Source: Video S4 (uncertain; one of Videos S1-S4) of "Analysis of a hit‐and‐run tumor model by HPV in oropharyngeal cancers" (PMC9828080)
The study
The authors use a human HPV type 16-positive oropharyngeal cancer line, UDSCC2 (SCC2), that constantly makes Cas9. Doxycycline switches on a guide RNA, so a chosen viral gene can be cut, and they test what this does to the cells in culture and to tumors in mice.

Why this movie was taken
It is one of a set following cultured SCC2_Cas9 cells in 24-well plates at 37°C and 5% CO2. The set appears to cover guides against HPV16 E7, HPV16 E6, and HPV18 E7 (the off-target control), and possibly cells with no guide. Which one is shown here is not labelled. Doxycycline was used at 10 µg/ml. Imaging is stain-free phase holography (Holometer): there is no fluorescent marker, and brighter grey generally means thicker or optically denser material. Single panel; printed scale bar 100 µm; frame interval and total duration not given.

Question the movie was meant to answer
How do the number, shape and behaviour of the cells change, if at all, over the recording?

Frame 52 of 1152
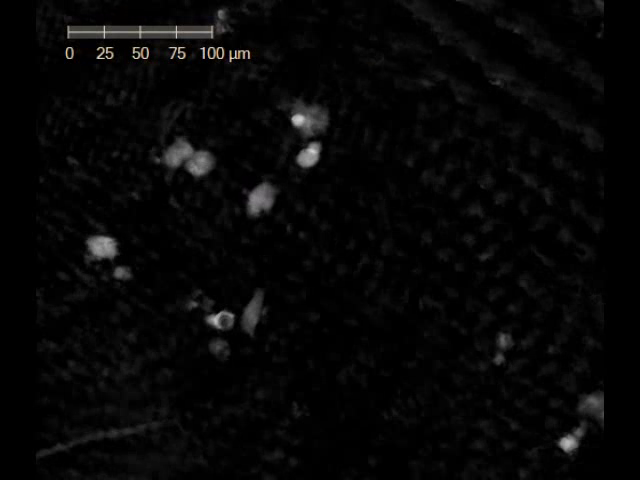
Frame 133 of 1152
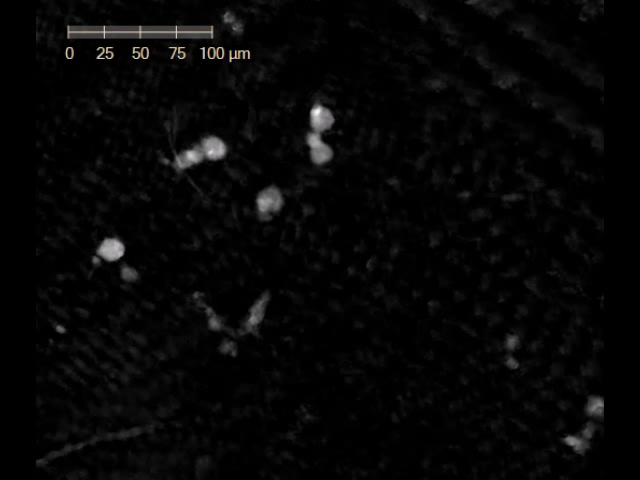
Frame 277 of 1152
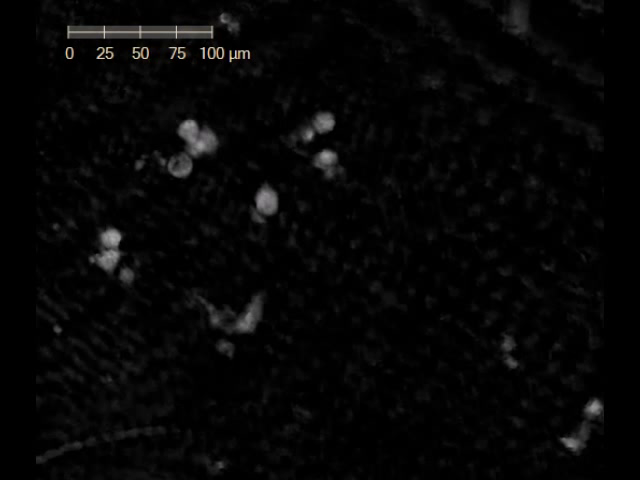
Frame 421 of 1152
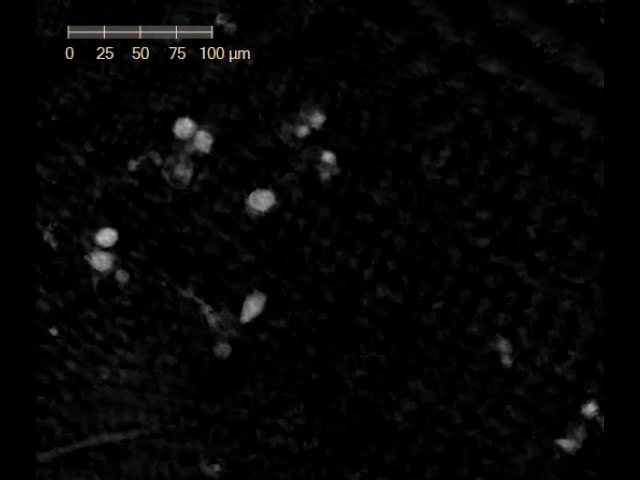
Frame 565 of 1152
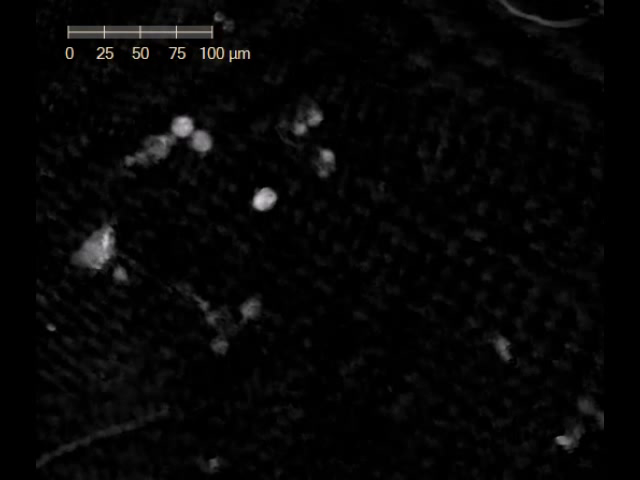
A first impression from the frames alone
Two well-separated daughters become one body hundreds of frames after division. A smooth round parent splits near frame 145 into two similar bodies. They stay distinct but touching through about 493. One is first smooth and round, while the other is irregular and adherent. By 526 there is one broad triangular body with a bright ridge along one edge. My notes recorded no loss of summed optical thickness, so neither daughter was simply lost. Late abscission failure through a persisting bridge, sister fusion, entosis-like uptake of the rounder cell, or close overlap could each explain it. The ridge at the rounder sister's last position, still present to about 709, favours a sister lying on, under or inside the other. That long delay is unusual for simple cytokinesis failure, and it would produce a binucleate or cell-in-cell state in a p53/RB-compromised tumour line.

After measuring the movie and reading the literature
Separated sister cancer cells rejoin a day later
In one pair of sister tumour cells, about 30 hours after division the two bodies joined into one within about half an hour and did not visibly come apart for the last 53 hours of the film; whether they truly fused could not be tested.

The deciding tests, membrane continuity and nuclear count, cannot be made in this unlabelled movie, and the evidence is one sister pair in one of four movies. What follows separates what is seen from what is inferred.

Seen: a round cell at the far left divides at about frame 143. Its two daughters stay neighbours but distinct for about 360 frames, one round and smooth, the other irregular and attached. If 96 h fill the 1152 frames, that is about 30 h (inferred). They touch on and off; at 211-250 the gap falls to background, so the cytoplasm was not broadly continuous then, though a fine thread could remain.

They then join quickly: two domes at 507, one at 509, the round outline gone by about 513. Summed grey changes from 119.7k at 505 to 113.5k at 529, so no daughter was lost, and there is no splice. The joined body spreads, elongates, retracts, re-extends and finally rounds, its mass proxy rising to about 182k, without visible re-separation for about 53 h. The first reader's observation is confirmed. The bright ridge is real but narrow and does not support an intact sister inside or on top.

Inferred: coalescence into one cell, about 55%. Several measurements go against it. In movie s001 a three-body group had one smooth outline for about 7 h and then separated, so neither outline nor dome count proves fusion. In the present body two domes return in 25-35% of frames at 661-740, and bright bands at 919-945 and 1041 and a line near 1121 could be overlapping cells. In its favour, retraction at about 950-985 and rounding from 1047 did not reveal two cells, and thickness was not doubled. Lasting overlap or adhesion gets 32%, engulfment 10%. Binucleation, bridge regression versus fusion, and any role of Cas9 or E7 loss are untested.

The source passages, Figure 1, figure s002 and the supplement do not mention the event; Figure 2 and three supplementary figures, on tumours and mouse cells by their legends, were not opened. The nearest paper opened, PMC6721694, reports fusion of heat-stressed pairs and describes irradiated HeLa sisters drawn back into a binucleate cell by a chromatin bridge. What remains new is at most a single, long-delayed example in this cell line, with no confirmed repeat in three other movies surveyed by eye.

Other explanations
1. Two unfused sisters tightly adherent or overlapping: about 32%. For: the s001 group re-separated after about 7 h as one smooth outline; sheets there show transient seams (1081, 1131); returning two-dome frames and late bright bands here. Against: no re-separation in about 640 frames, including two retractions. 2. Entosis-like or cannibal uptake: about 10%. For: a rounded sister enters an adherent one. Against: no cup, vacuole ring or persistent internal sphere at 507-545; a hollow ring body in s001, of unknown identity, shows that such rings are visible in this imaging. 3. Loss of one daughter with spreading of another cell, focus change or splice: about 3%. Against: mass nearly conserved, debris stable, continuous frames.

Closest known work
Nearest opened: PMC6721694 (passages). Heat-stressed MGC-803 and MCF-7 pairs fuse in about 123.5 and 46.9 min, 6.7% and 4.1% after stress against 0.2% and 0.4% spontaneously. It also describes Hurwitz & Tolmach 1969 and Sasaki & Hayashi 1979: irradiated HeLa sisters joined by a chromatin bridge retract into one binucleate cell. Same: separated cells under stress become one, in HeLa as sisters. Left as new: one possible example in UDSCC2_Cas9 cells with a delay of about 30 h and no visible bridge at 211-250; the older originals were not read, so the delay may not be new. Abstracts or openings only, not opened: PMC6702736 (detached fibroblasts with delayed abscission, some binucleate after re-adhesion), PMC9957731 and PMC11269155 (polyploid giant cancer cells by fusion or failed cytokinesis), PMC4127252 (HPV16 E7 disruption causes apoptosis; opening mentions no fusion), PMC9585945 (Cas9 cutting can give chromosome bridges).

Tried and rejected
Splice or stage jump at the merger: rejected. Loss of one daughter: rejected by mass. Single smooth outline or single dome as proof of fusion: rejected, because the same count gave one dome for an s001 group that later separated. Ridge as an intact sister: not supported. Growth comparison with the upper pair: segmentation failed in most frames and was dropped. The upper pair in this movie briefly overlaps at 847-851 and is apart by 855, a warning against single frames.

